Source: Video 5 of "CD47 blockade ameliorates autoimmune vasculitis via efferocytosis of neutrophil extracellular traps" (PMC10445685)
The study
The authors ask whether CD47, a surface "don't eat me" signal, affects the uptake of dying cells by macrophages (efferocytosis) in ANCA-associated vasculitis, using patient tissue, human cell cocultures and a mouse model.

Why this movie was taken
It is one of five time-lapse movies of neutrophils cocultured with macrophages. The five conditions are nonstimulated neutrophils, apoptotic neutrophils, NETs, NETs with control antibody and NETs with anti-CD47 antibody. By their order in the paper, this is probably NETs (TNF-α plus patient ANCA-IgG) pretreated for 30 min with mouse IgG1 control antibody; the caption does not confirm the condition. Green: human blood neutrophils labelled with CMFDA. Red: human monocyte-derived M1 macrophages labelled with PKH26. Neither dye specifically marks NET DNA. Single panel; images every 7 min from the start of coculture; printed clock 0:00:00 to 1:03:00 (h:min:s). No scale bar is visible in the frames supplied.

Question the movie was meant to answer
Do macrophages take up neutrophils during the first hour of coculture in this condition, and if so, how many and when?

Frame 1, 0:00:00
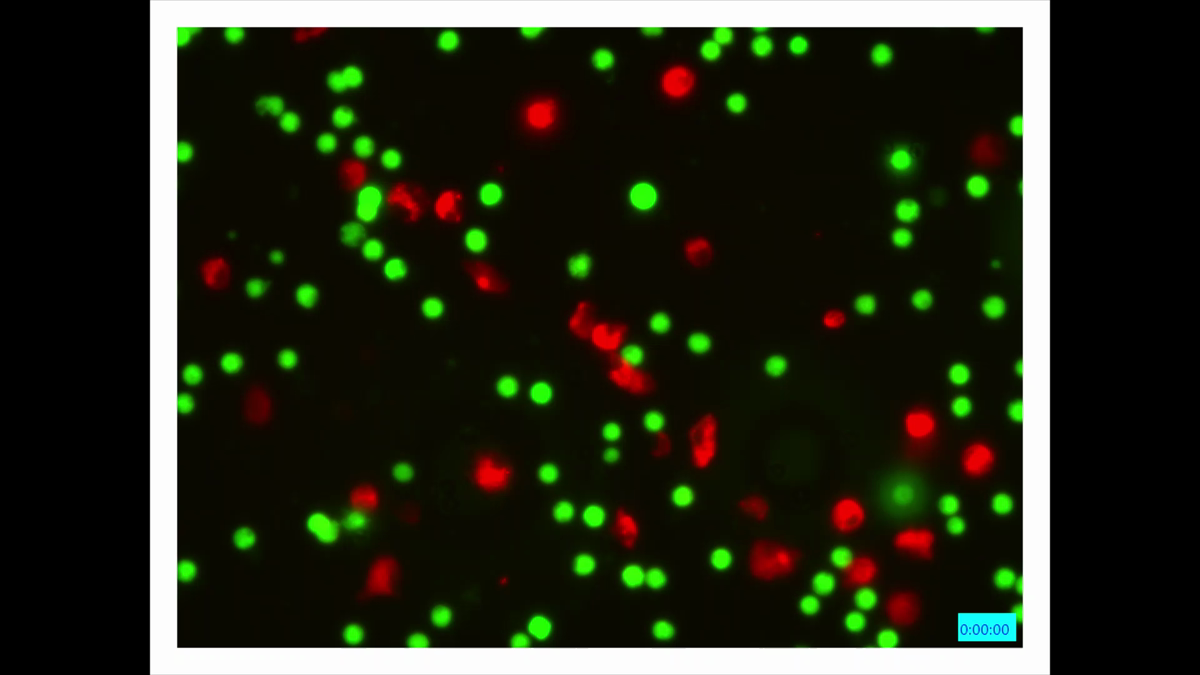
Human neutrophils and M1 macrophages have just been brought together, and the encounter is still at the stage of scattered cells and chance contacts. In efferocytosis, a macrophage touches a dying cell, reads "eat me" signals such as phosphatidylserine, and wraps its membrane around the target. CD47 on the target opposes this by engaging SIRPα on the macrophage, which restrains the actin machinery of engulfment. If this is the control-antibody condition, as seems probable, that brake should be unblocked, and the movie asks how much uptake still occurs within an hour.

The CMFDA-labelled neutrophils outnumber the macrophages, and most are compact, round and bright, so they still hold their cytoplasmic dye. A few are dim or ringed by a diffuse halo; they may be leaking or damaged, or simply lie out of focus. NETs cannot be judged, since neither dye marks their DNA. The PKH26-labelled macrophages are larger and range from round to elongated, with patchy membrane dye, suggesting that some are adherent and spreading. Several already touch neutrophils, including one neutrophil lodged beside a central macrophage cluster and a hazy one against a macrophage in the close-up. I see no neutrophil clearly enclosed, and contact or overlap alone does not establish uptake.

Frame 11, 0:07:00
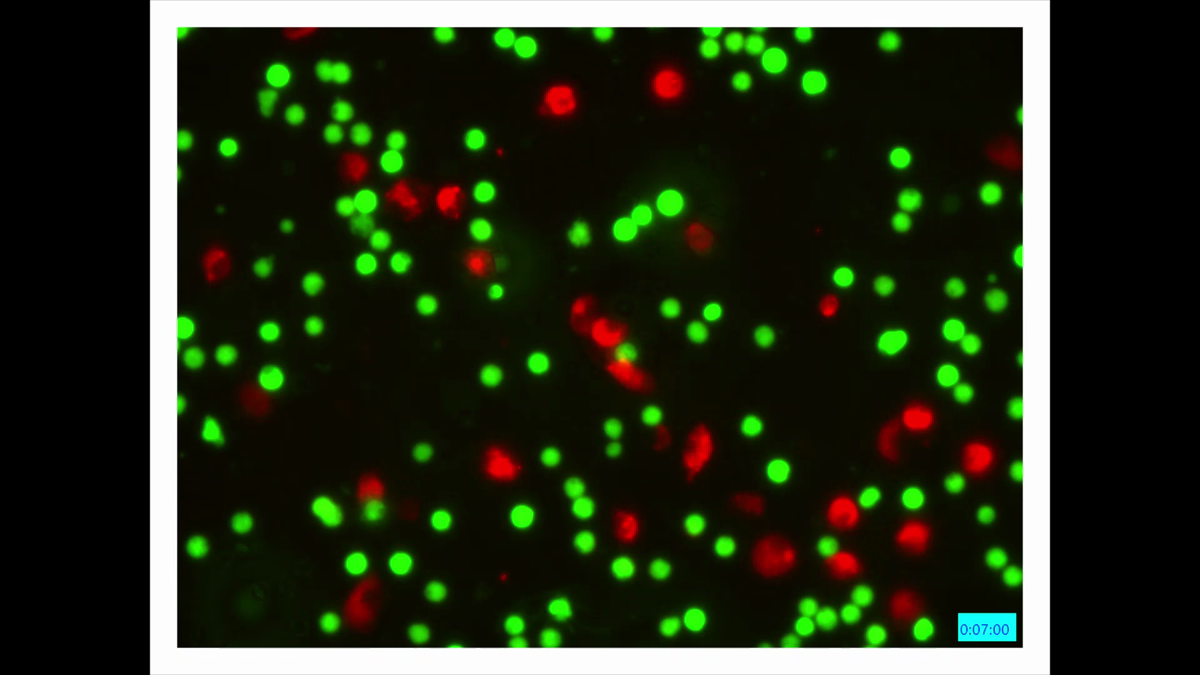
Neutrophils are still settling onto the macrophage layer, so the first seven minutes mainly increase the chance of contact. Many extra CMFDA-bright, sharply round neutrophils now lie among the earlier ones. The haloed neutrophil near the macrophages has gone, and a sharp one sits close to its place. That cell was probably still sinking into focus, which weakens my earlier suggestion of leakage.

The macrophages largely hold their positions but remodel: one broad cell has rounded up, an elongated one has drawn out a tapered end, and a crescent-shaped cell has come into view beside a bright neighbour. Actin-driven probing could explain the shape changes, though settling could contribute.

Three contacts persist: the neutrophil in the central cluster, a hazy one now overlapping its macrophage's edge, and a pair that has shifted together. The last suggests adhesion, the step before engulfment. None of these neutrophils is clearly enclosed, so I count no definite uptake yet.

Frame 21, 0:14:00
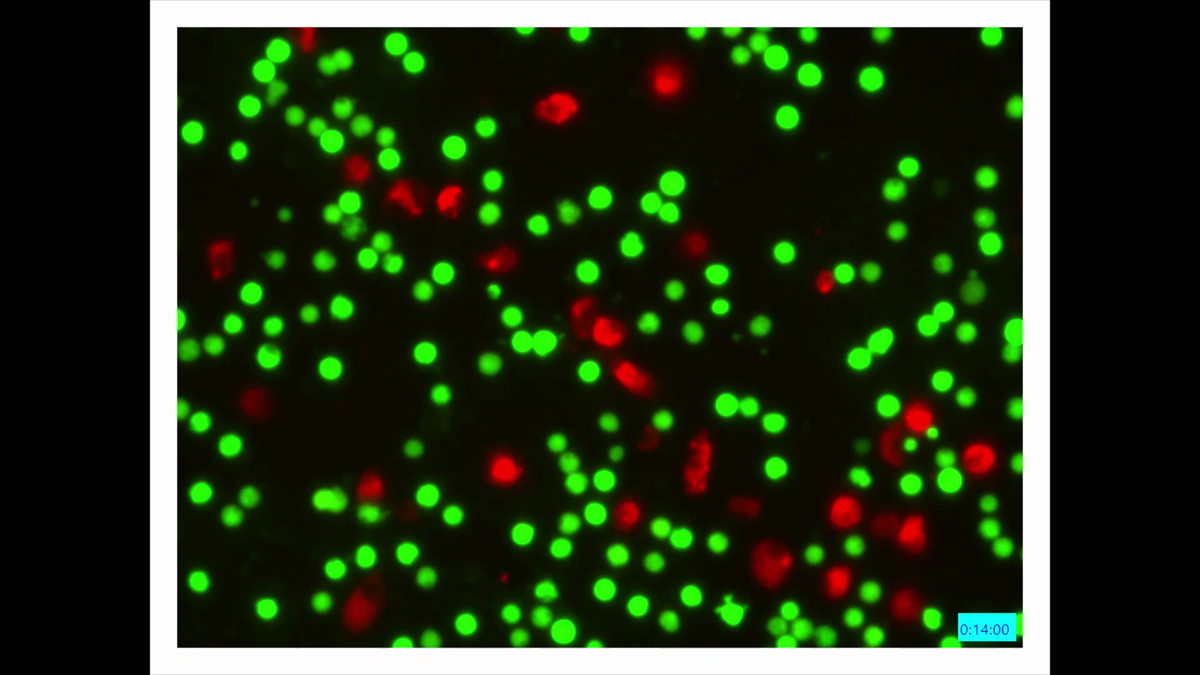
The neutrophils and macrophages are still making reversible contacts, and uptake has not clearly begun. The neutrophil lodged in the central macrophage cluster has left its place, and neither macrophage there has gained CMFDA signal. A freshly swallowed cell should still be bright, so it more likely detached. The neutrophil now just outside the cluster is brighter and larger than the lodged one was, so it is probably a new arrival. The hazy neutrophil still touches its macrophage but overlaps it less, so that contact has not progressed to enclosure. One small, isolated macrophage now touches a bright neutrophil.

The macrophages continue to remodel: one has stretched into a long, ragged band, consistent with adhesion and actin-driven spreading. Beside the crescent-shaped macrophage, two small CMFDA-positive bodies have appeared, one at its hollow side. They could be neutrophil fragments, and the hollow a cup, but no closure is visible.

Settling is at its fastest, with nearly half as many neutrophils again in view as seven minutes earlier. One now bears knobbly projections, which could be blebs of a dying cell or activated protrusions; neither identifies a NET. Definite uptake remains zero.

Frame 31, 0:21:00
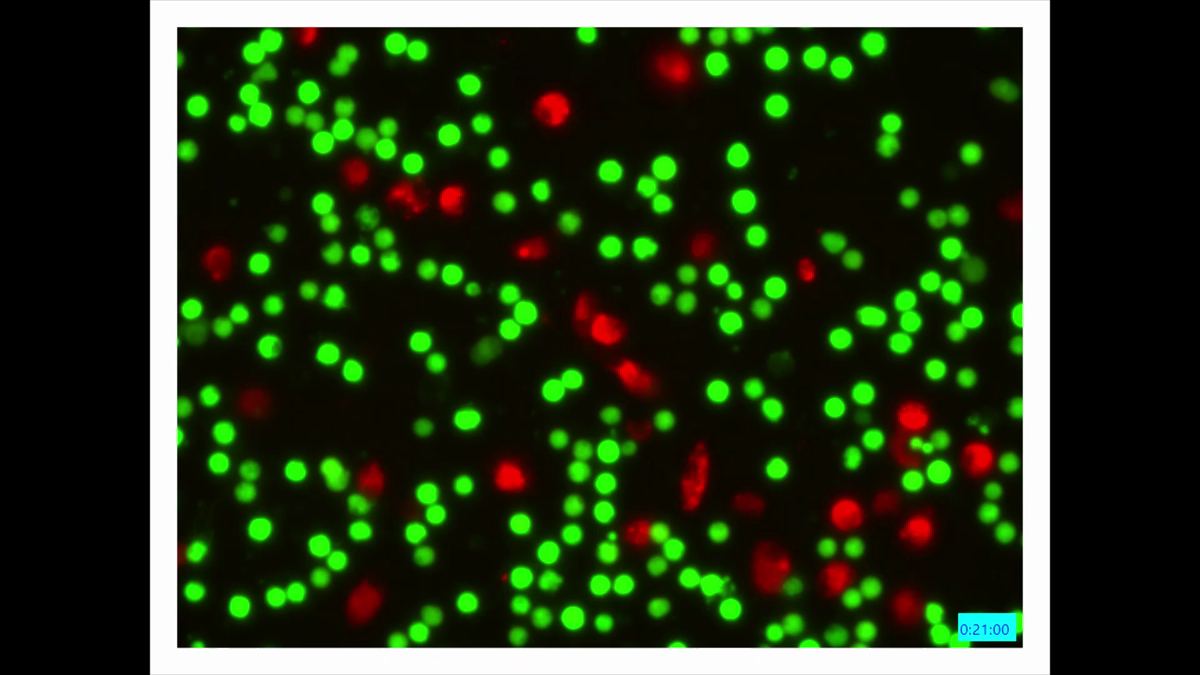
The macrophages are still sampling neutrophils without holding them. One small macrophage that touched a bright neutrophil now stands apart from all neighbours and carries no visible CMFDA, so that contact most likely ended by release or by drift rather than engulfment. Above the central cluster, another macrophage has closed about half the distance to a rough-surfaced neutrophil while that neutrophil barely moved, which looks like active crawling. Near the bottom, a macrophage has come up against a neutrophil, and a dim neutrophil now touches the edge of a broad macrophage, so contacts are turning over.

The crescent-shaped macrophage remains a candidate for fragment uptake. Its hollow is less distinct, and the two small CMFDA-positive bodies now lie side by side at its mouth. It may be spreading around or beneath them, but overlap in this view cannot show closure.

Several neutrophils are faint and hazy, and a cell that is probably the knobbly one still bears projections and now has small bodies clustered beside it. Blebbing and fragmentation during death would fit, but would not identify a NET. Neutrophils are still arriving. Definite uptake remains zero.

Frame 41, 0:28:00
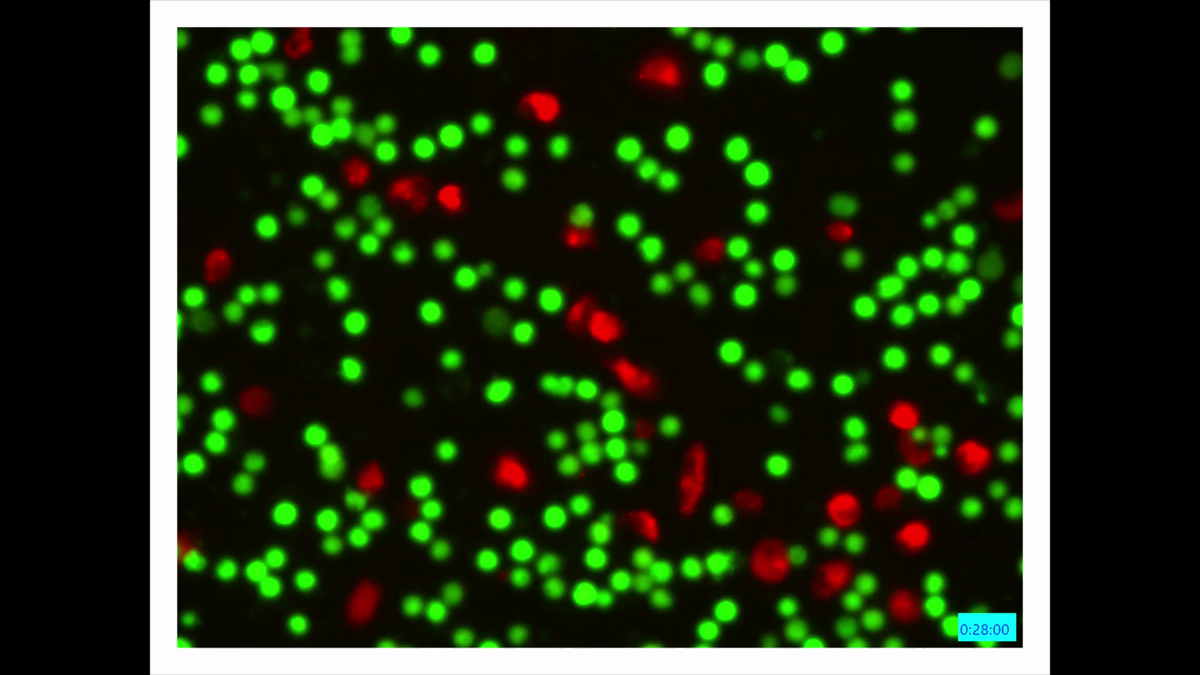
The macrophages are now crawling as well as sampling, and one has brought itself into a new contact. The small macrophage above the central cluster has moved about two neutrophil widths, while its target stayed nearly still, and now presses against that rough-surfaced neutrophil, with CMFDA and PKH26 overlapping at the junction. Directed travel of this kind suggests attraction by the neutrophil, though no signal is reported. Most of the neutrophil still protrudes, so this looks like tethering or perhaps an early cup. The small macrophage that had stood alone has also travelled, ending just below a dim neutrophil; that neutrophil moved the same way, so fluid drift may have carried both.

One other contact has failed. A macrophage below the centre has lost its adjoining neutrophil and curved into a CMFDA-free arc, which suggests release. The crescent-shaped macrophage has curled into a ring around a dark hollow. Its two small CMFDA-positive bodies have separated: one sits at the mouth of the ring and the other beside a neighbouring neutrophil. The ring could be a cup, but its hollow holds no CMFDA.

Several other macrophages show dark hollows too, which are not evidence of a freshly swallowed neutrophil. Definite uptake remains zero.

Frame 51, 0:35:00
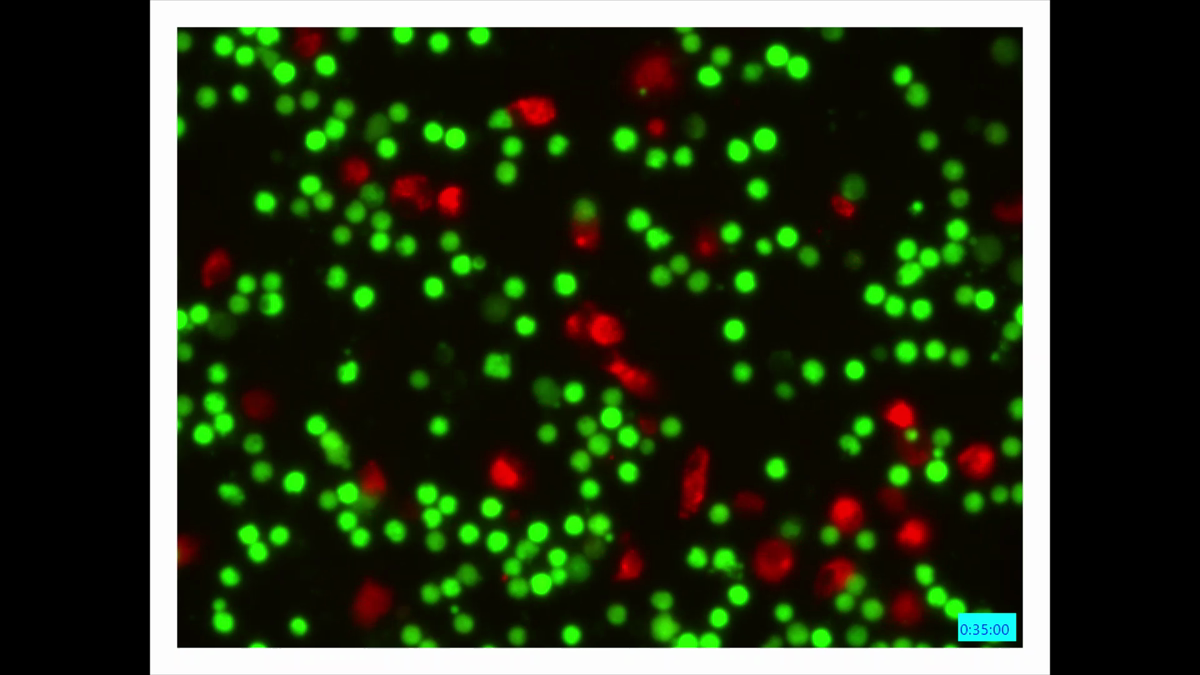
The macrophages are turning some brief contacts into longer attachments. The broad macrophage above and to one side of the central cluster has extended a tapered process onto a neutrophil, which still holds about as much CMFDA as most cells in the field. Nearer the cluster, the small macrophage has kept its rough-surfaced neutrophil for seven minutes and lengthened against it. Their overlap has not grown, but the neutrophil has lost about a third of its CMFDA signal, so this looks like a firm tether to a failing cell rather than an advancing cup. The small lone macrophage has closed its gap and touches a dim neutrophil.

In the close-up, one neutrophil has become lobed, another irregular with a small satellite, and a large, faint cell lies nearby. Blebbing and dye loss through a permeable membrane would fit; neither shows NET release. The neutrophils are dimming as a population, which bleaching could explain, so fading alone is weak evidence of death. The hazy neutrophil at the foot of a close-up macrophage is now a diffuse patch overlapping its edge.

A tiny CMFDA spot on the topmost macrophage may be an attached fragment. Definite uptake remains zero.

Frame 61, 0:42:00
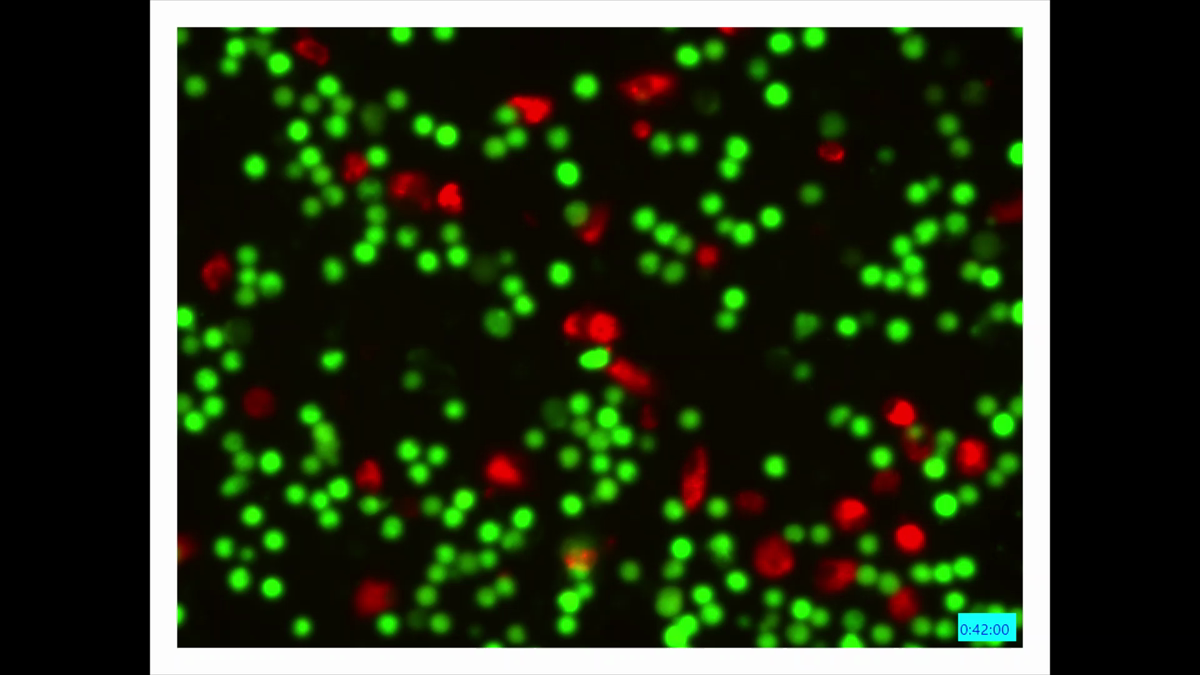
The macrophages are holding two neutrophils more closely. The broad macrophage above the cluster now has its neutrophil in a notch, with a thin PKH26 veil reaching its near side, so a shallow cup may be forming. In the lower centre, one macrophage has probably crawled over two neutrophil widths into a hazy neutrophil, leaving a thin trail, and PKH26 overlaps much of that cell's CMFDA. PKH26 shows no hollow there, so a macrophage lying over or under the neutrophil fits as well as engulfment.

A very bright, elongated neutrophil has lodged against the central cluster. At the crescent-shaped macrophage, a small CMFDA-positive body is dimmer and falls within the cell's outline, possibly a captured fragment. The macrophage above the cluster still flanks its dim neutrophil without further overlap. In the close-up, the diffuse patch has become a defined, spiked neutrophil at nearly the same place, so it was probably out of focus rather than broken up.

Many neutrophils have shifted together, and the small lone macrophage and its dim neighbour moved about two and a half to three widths with them. Loose cells are probably being carried by fluid. The lobed neutrophil is probably the large, rounder cell now nearby, consistent with swelling. Definite uptake remains zero.

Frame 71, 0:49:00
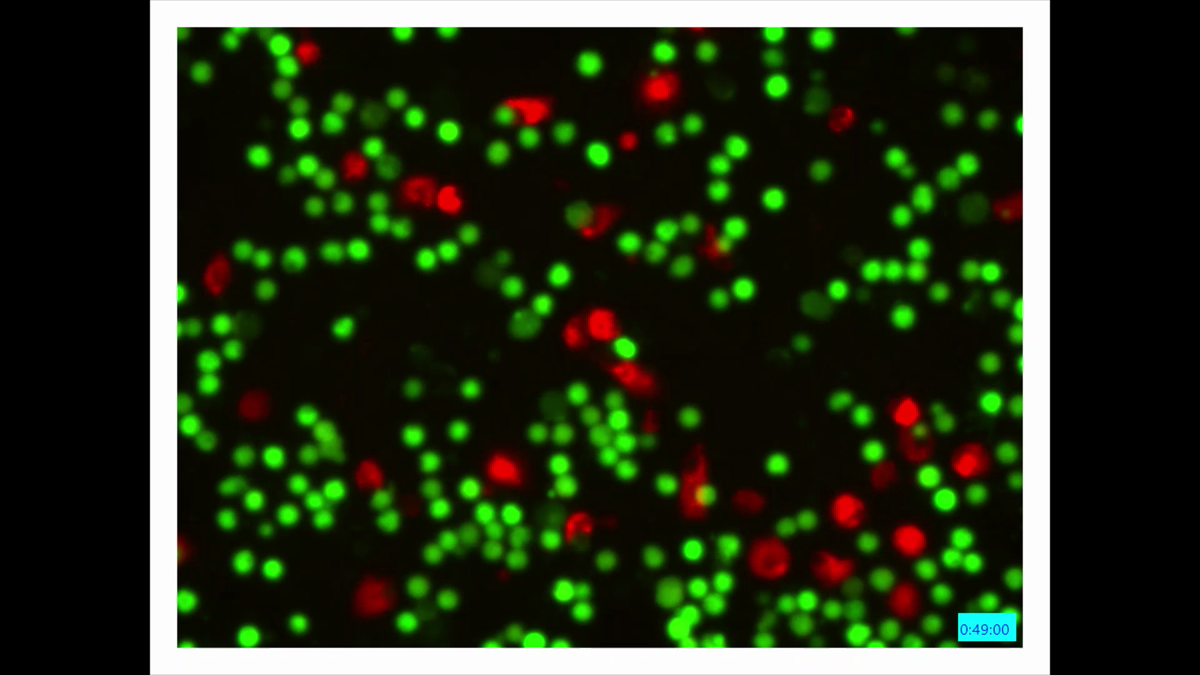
The macrophages are gaining new close contacts, but the lower-central candidate has not held up. That macrophage has separated from most of the overlapping CMFDA signal and curved into an arc, with a dim CMFDA body in its hollow and a faint, hazy neutrophil beside it. Engulfment now looks less likely; the arc could be a cup around a remnant, but it is open. The broad macrophage above the cluster instead keeps its neutrophil in the notch, and PKH26 now borders about two-fifths of it, so this shallow cup is the better candidate.

Two macrophages have new overlaps: the elongated one at its lower edge, and a resident cell above and beyond the central cluster, which has stretched into an irregular shape against a neutrophil. PKH26 is not hollowed around either target, so simple overlap is likely. The small lone macrophage has drifted on and no longer overlaps its dim neighbour. The bright neutrophil in the central cluster has moved between two macrophages and touches both.

The macrophage above the cluster has flanked its neutrophil for at least 21 minutes. That neutrophil has paled and widened by about a quarter, consistent with swelling and membrane failure. The crescent-shaped macrophage's small CMFDA body remains within its outline. Definite uptake remains zero.

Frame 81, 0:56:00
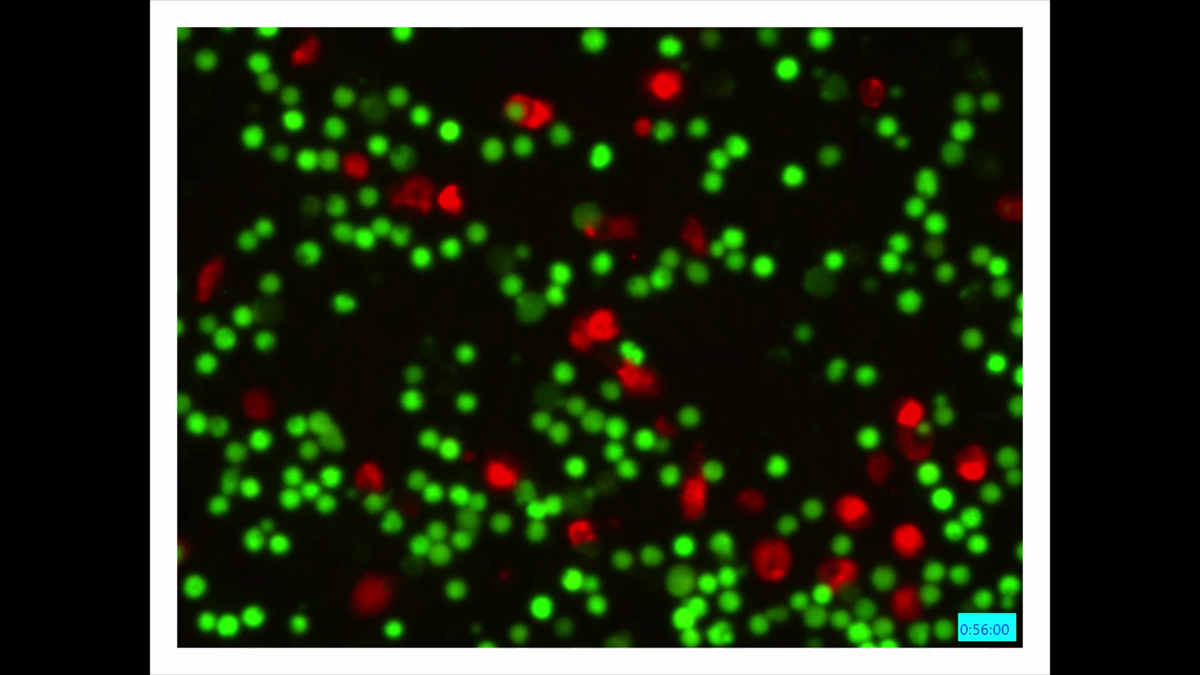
One macrophage now gives the clearest sign of engulfment in progress. The broad macrophage above and to one side of the central cluster has advanced around the neutrophil it held in its notch. PKH26-labelled membrane now borders about three-quarters of that cell, up from about two-fifths, and PKH26 is hollowed where the CMFDA sits. Its CMFDA has also dropped faster than that of the field as a whole. This fits a phagocytic cup advancing around the target, though a cell pressed above or below would be hard to exclude without depth, and persistence is needed.

The other two new overlaps failed. The elongated macrophage's neutrophil now lies beside it, and the resident macrophage has pulled back without visible CMFDA. The macrophage above the central cluster has moved off its swollen, pale neutrophil, so that long adhesion ended without engulfment. A PKH26 spot stays at the neutrophil's edge and could be a retraction remnant or a thin tether.

In the central cluster, the bright neutrophil is now two-lobed but still outside the macrophages. In the lower centre, the arc has compacted and the CMFDA in its hollow is barely visible. The crescent-shaped macrophage keeps its small CMFDA body, probably a fragment. Definite uptake remains zero, with one probable whole-cell event.

